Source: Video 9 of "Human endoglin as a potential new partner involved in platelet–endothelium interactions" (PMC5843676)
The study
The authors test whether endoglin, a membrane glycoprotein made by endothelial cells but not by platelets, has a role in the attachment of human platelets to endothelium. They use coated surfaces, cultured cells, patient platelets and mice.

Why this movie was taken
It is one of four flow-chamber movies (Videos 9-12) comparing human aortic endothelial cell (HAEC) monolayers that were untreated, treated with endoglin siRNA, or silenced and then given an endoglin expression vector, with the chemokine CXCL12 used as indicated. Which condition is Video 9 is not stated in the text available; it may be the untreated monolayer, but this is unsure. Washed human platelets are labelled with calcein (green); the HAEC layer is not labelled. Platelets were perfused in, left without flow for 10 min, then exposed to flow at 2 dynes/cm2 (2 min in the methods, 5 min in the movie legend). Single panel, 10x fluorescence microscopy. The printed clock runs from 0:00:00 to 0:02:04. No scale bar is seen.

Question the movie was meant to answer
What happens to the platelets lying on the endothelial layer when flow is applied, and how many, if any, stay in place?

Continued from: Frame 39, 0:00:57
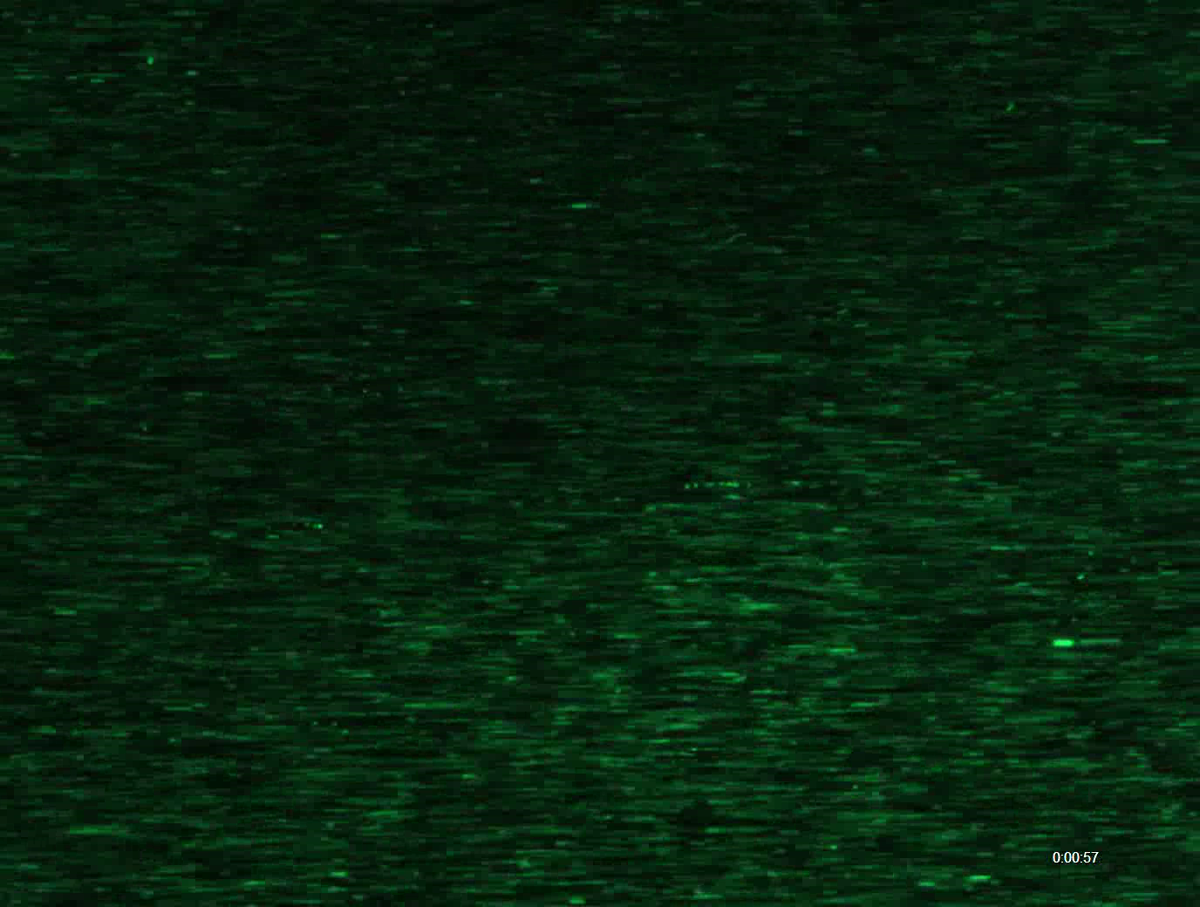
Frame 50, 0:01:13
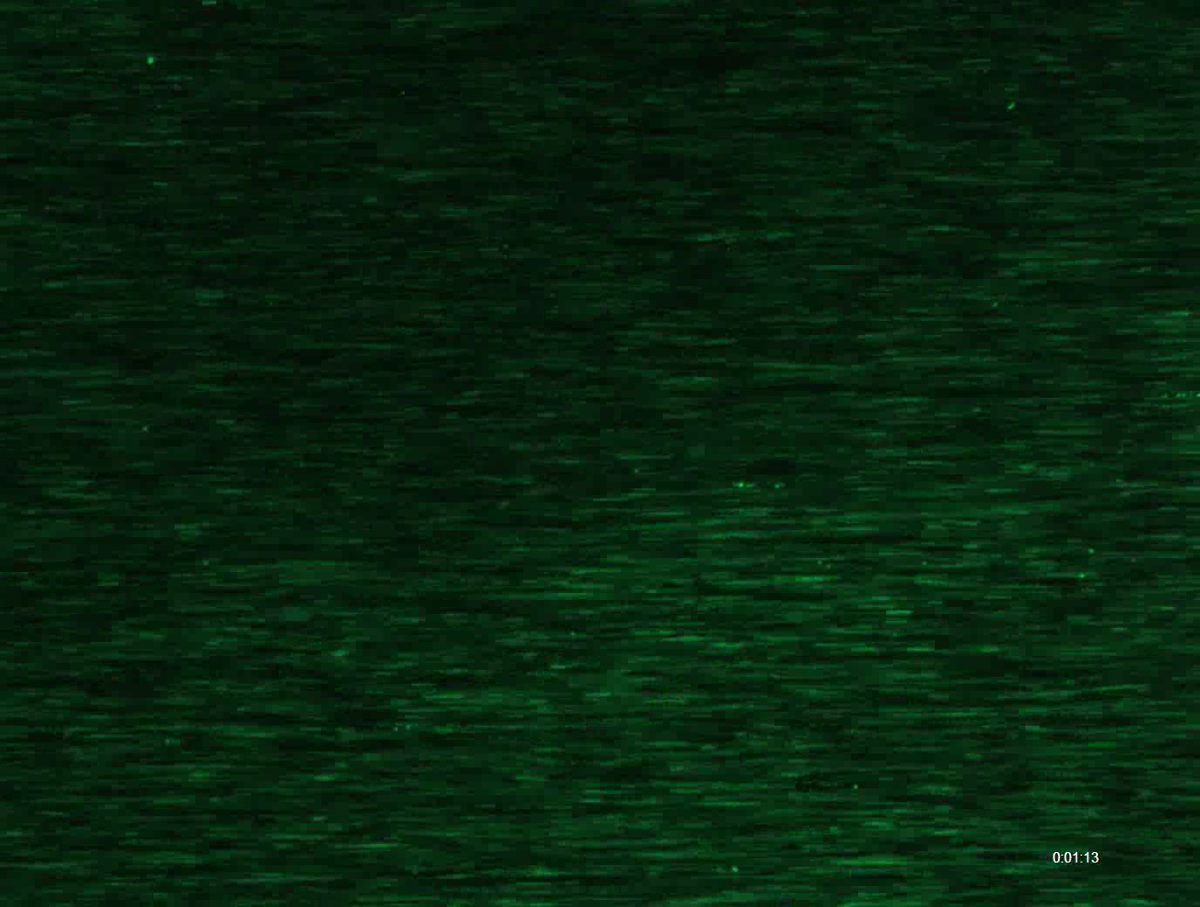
Most platelets still pass over the endothelium unbound, but the few that resist have now withstood 16 more seconds of drag. The points near both upper corners, halfway down near the downstream edge, toward the upstream edge and near the lower edge are unchanged in place. Such stability fits platelets held by several bonds, though fixed debris remains possible.

The dot row just below mid-field, which had been creeping, breaks up. Its downstream part is gone by 1:00, probably swept off, while two dots at its upstream end and a third slightly farther upstream, first clear at about 0:58, then stay fixed through 1:13. The third may be a platelet caught under flow, suggesting that occasional capture can occur; a dot exposed as neighbours cleared is the alternative.

Streaks are often fainter and longer than at 57 s, but they vary between moments. The slowest near-wall platelets may be washing out, or the flow may be fluctuating. The held platelets still show no sign of gathering others into a growing clump.

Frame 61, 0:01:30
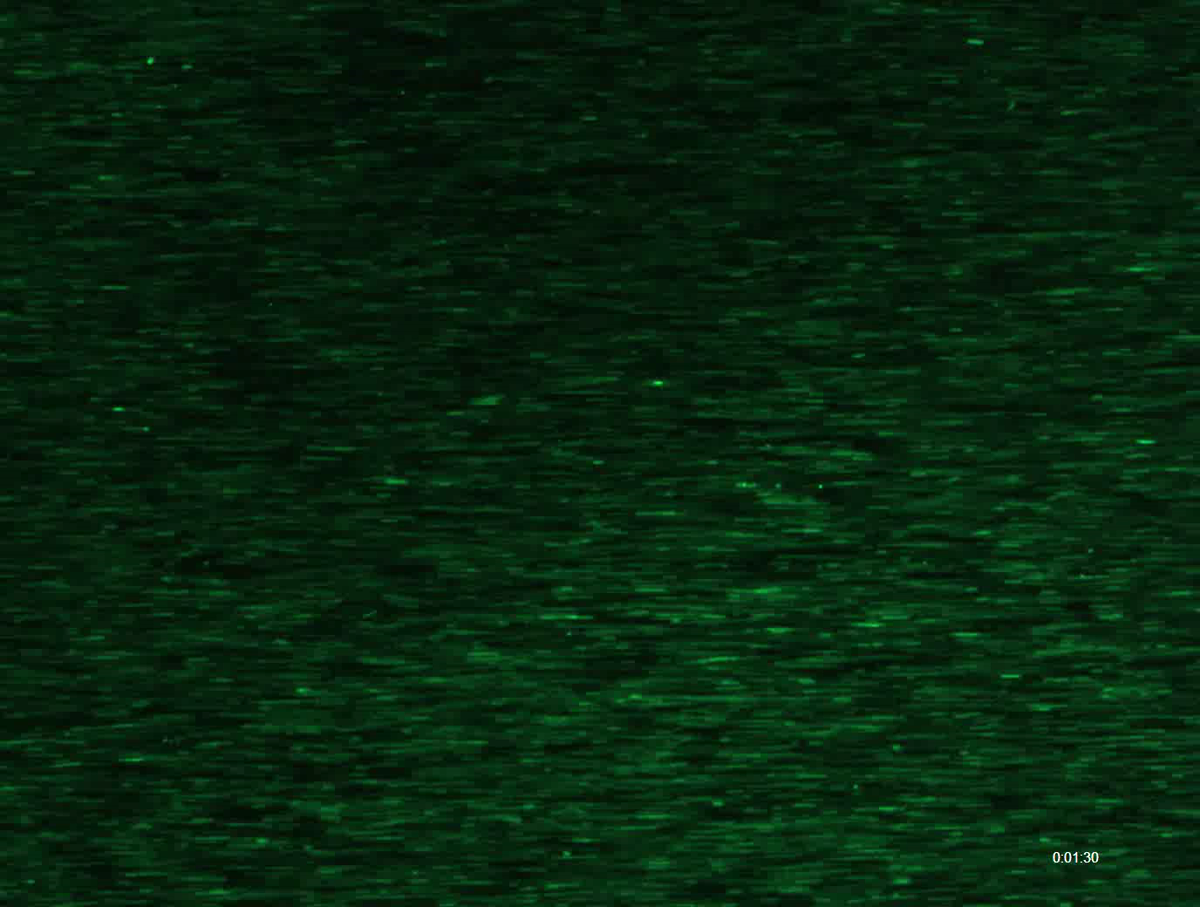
Flow still carries nearly all the platelets over the endothelium, and 17 more seconds of drag have released few, if any, of those that resist it. The points near the upper downstream corner, halfway down near the downstream edge and near the lower edge keep their places; those near the upper upstream corner and toward the upstream edge are fainter but still traceable.

The dots just below mid-field also stay put, and a sharp point joins their line a little upstream, holding its position from 1:27 to 1:30. This may be a fresh capture, but three seconds is short, and an already held platelet may simply have been unmasked.

Streaks are long and faint at 1:13 and 1:21 but shorter and crisper at 1:16, 1:24 and 1:30. This return weakens my suggestion that slow near-wall platelets are washing out; the flow probably fluctuates, perhaps from the pump. No held point has grown into a clump, so there is still no sign of platelet-to-platelet recruitment.

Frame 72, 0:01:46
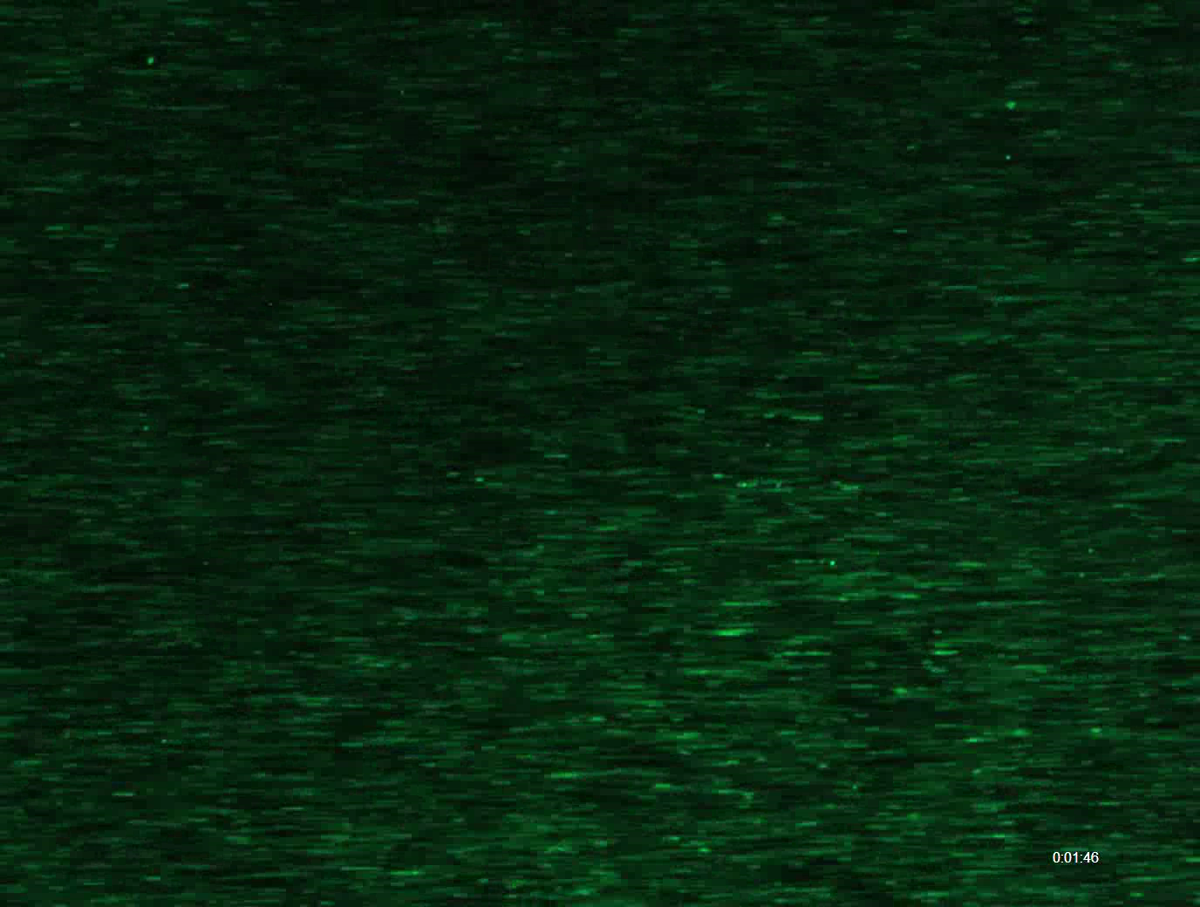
The bonds holding the most recent arrival below mid-field probably failed: its sharp point holds its position through 1:39, then is missing from 1:40 to 1:46. The two dots just downstream of it stay visible in those same moments, so masking is unlikely. It had been seen in place for about 12 s, which suits a platelet held by only a few bonds that never strengthened, as usually requires integrin activation and spreading.

Another platelet shows the intermediate behaviour, creeping rather than holding or leaving. Further below mid-field, a bright point seen at 1:42 moves steadily downstream on one line, by about four platelet widths by 1:46, while free cells cross the field in about the time between views. Its bonds probably break and re-form as the drag pulls it along.

The older points last longer. Those near the upper downstream corner, halfway down near the downstream edge, toward the upstream edge and near the lower edge remain in place, and the one near the upper upstream corner is bright again, so its earlier faintness was not release. They probably carry more bonds, though fixed debris remains possible. Most platelets still stream past without forming clumps.

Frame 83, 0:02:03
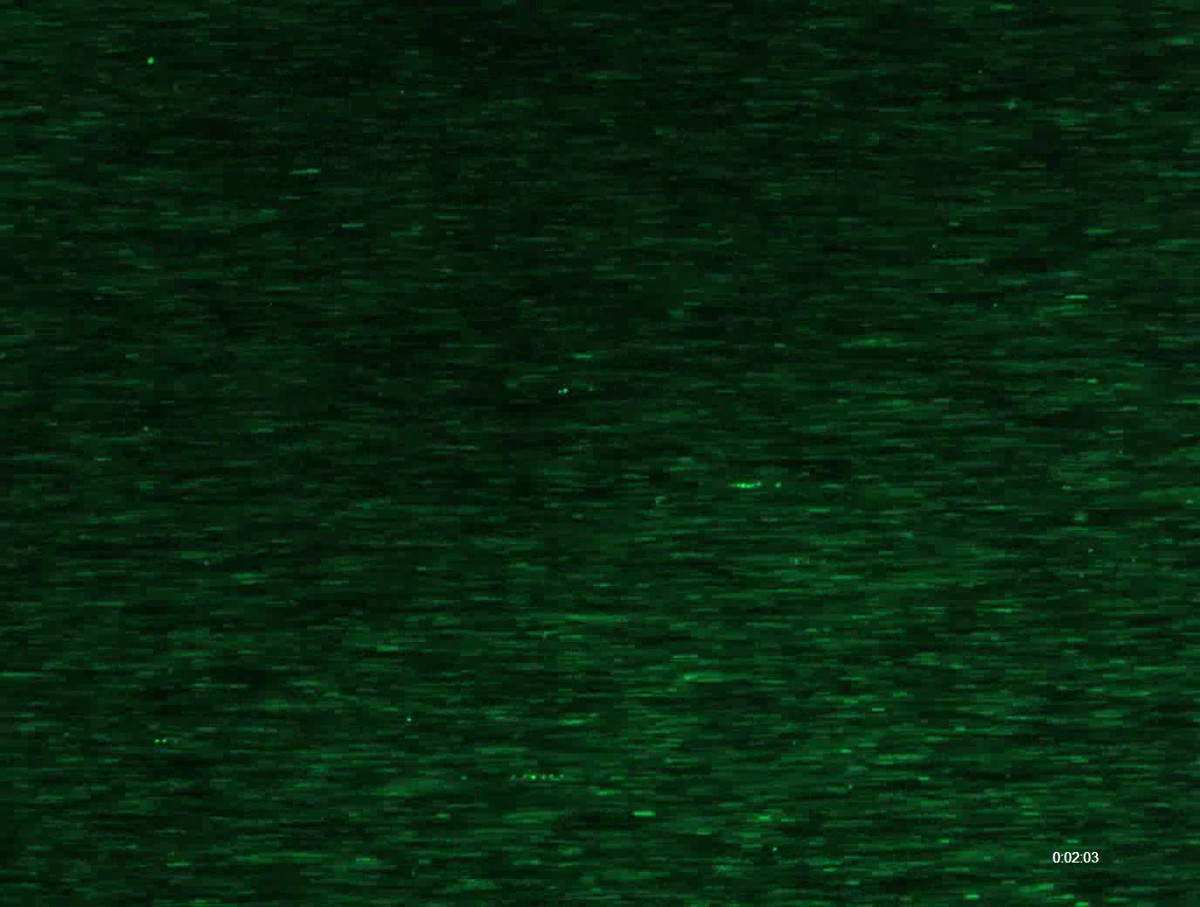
After about two minutes of flow, the endothelium still holds only a sparse set of platelets while most stream past. The points near the upper downstream corner, halfway down near the downstream edge and toward the upstream edge remain in place, and the one near the upper upstream corner is fainter. The dots just below mid-field also persist, supporting durable attachment, though debris remains possible.

Other platelets creep along the drag. The bright one below the mid-field row moves on to about 1:49, then slows to less than two platelet widths in the next 11 s, as if enough bonds had formed to brake it, and has almost vanished by 2:03, so that hold failed. New dots near the lower edge, clear by 1:54, shift about a platelet width or two downstream by 2:03. Another above mid-field, faint from about 1:49, moves about eight.

The older points stay fixed meanwhile, so stage drift cannot explain these shifts. Slow, slowing movement in the flow direction is what brief bonds breaking and re-forming would give. There is still no sign of clump growth, and the dense traffic prevents an exact count.

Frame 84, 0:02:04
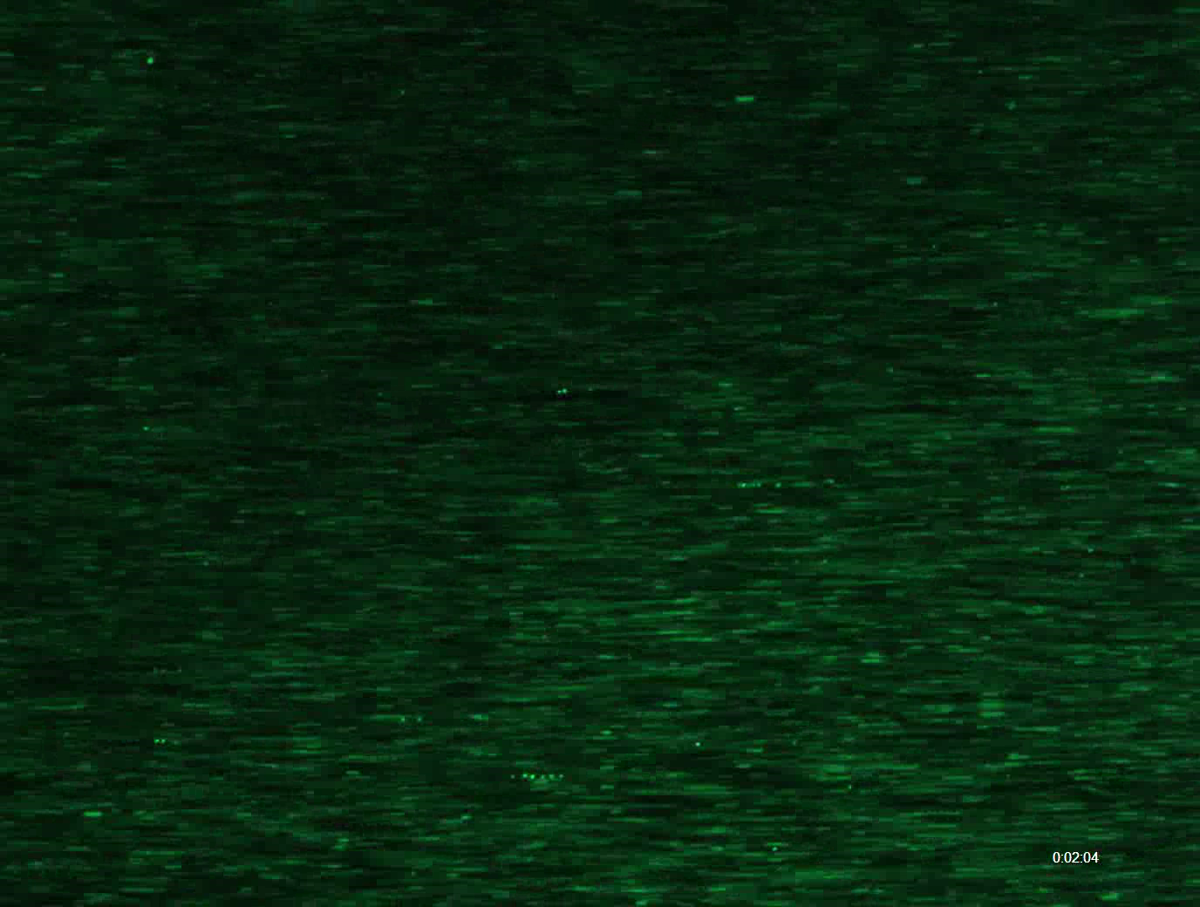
Over this last second the endothelium's hold on platelets barely changes: most still stream past, and the few resisting the drag stay put. The points near the upper downstream corner, halfway down near the downstream edge and toward the upstream edge persist, as do the recent dots above mid-field and near the lower edge. The row just below mid-field loses its brightest signal but keeps fainter dots in place, so a slow or passing platelet probably overlapped it a second ago. A new sharp point in the lower upstream half has been seen only once and cannot be called a capture.

Across two minutes, most platelets were never firmly bound. A small minority, perhaps one or two dozen against the several thousand present at the start, was probably held durably; others were held for seconds or crept downstream, without building clumps. That fits largely resting platelets on an endothelium offering few engaged ligands, though debris and dense traffic prevent an exact count. This movie alone cannot show whether endoglin or CXCL12 mattered; that needs the comparison conditions, ideally after unbound platelets are cleared.

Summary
Calcein-labelled, live platelets settled over an unlabelled endothelial monolayer, and flow then tested which had formed load-bearing bonds. At 0:00 about seven to eight thousand lay mostly as single cells. By 0:09 nearly all were moving, so most had been resting there without enough bonds to hold them. Their streaks lengthened steeply until about 0:18, as expected while shear built up, and by roughly another fifth after 1:00. Total calcein signal over the endothelium rose until about 0:20, as platelets from upstream joined the traffic, then fell by about a third by 0:52 and stayed nearly level. Held points did not dim, so this is fewer passing cells rather than bleaching.

A sparse minority resisted. Points near both upper corners, near the downstream edge and toward the upstream edge recur from early in the flow to 2:04, and dots just below mid-field from about 0:45. These are probably platelets held by several bonds, although fixed debris could look the same. Other holds failed: one near the lower edge after 10 s, one near the lower downstream edge between 0:34 and 0:36, and one held for about 12 s and lost by 1:40. A few platelets crept downstream before stopping or leaving. No held point grew into a clump.

This fits largely resting platelets finding few usable endothelial ligands. The integrins and ligands involved are not shown.

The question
Largely answered for this chamber. When flow starts, nearly all the platelets are carried away; 0:00, 0:09 and 0:18 show this clearly. From 0:40 to 2:04 about 12 to 22 points, depending on how faint a point is accepted, stay in place in most frames; 0:57, 1:13, 1:30 and 2:04 show them. Against the thousands present at the start, the visible held fraction is about 0.2–0.3 percent.

That is an estimate. Continuing traffic can hide dim attached cells, debris can mimic them, and later arrivals mix with the original population. By the same measure the three companion movies keep roughly 20, 30–40 and 70–110 points, so this one is at the low end, but their starting load and focus differ and their conditions are not labelled. The movie suggests weak overall attachment and cannot by itself show whether endoglin or CXCL12 changed it.

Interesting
1. Some platelets creep along the flow and slow down. One moves about ten platelet widths from 1:42 to 1:57, most of it in the first 7 s, nearly stops, and is gone by 2:03; another shifts about four widths by 0:31, holds to 0:34 and is carried off by 0:36. Bonds that break and re-form would do this. Confidence is high for the movement, moderate for the cause. High-speed imaging with and without GPIb or integrin blockade would test it.

2. Irregularly spaced dot rows lie along the flow (0:18, 0:57, 2:04), sometimes with a bright upstream end. They may be platelets sharing one anchoring line, such as the von Willebrand factor strings that activated endothelium can release and that recruit platelets (PMC8652131), fragments dragged from a held cell, or partly video traces. Confidence is low. Staining for von Willebrand factor, or cutting it with ADAMTS13, would separate these.

3. Some points last seconds and others more than a minute, and held platelets gather no visible clump. The lasting ones may have engaged more integrins, while weak activation, or endothelial nitric oxide, prostacyclin and CD39, may restrain recruitment. Confidence is moderate for the observations, low for the causes. Dwell times could be compared with CD41, active-integrin, P-selectin and endoglin staining, with ADP as a positive control.

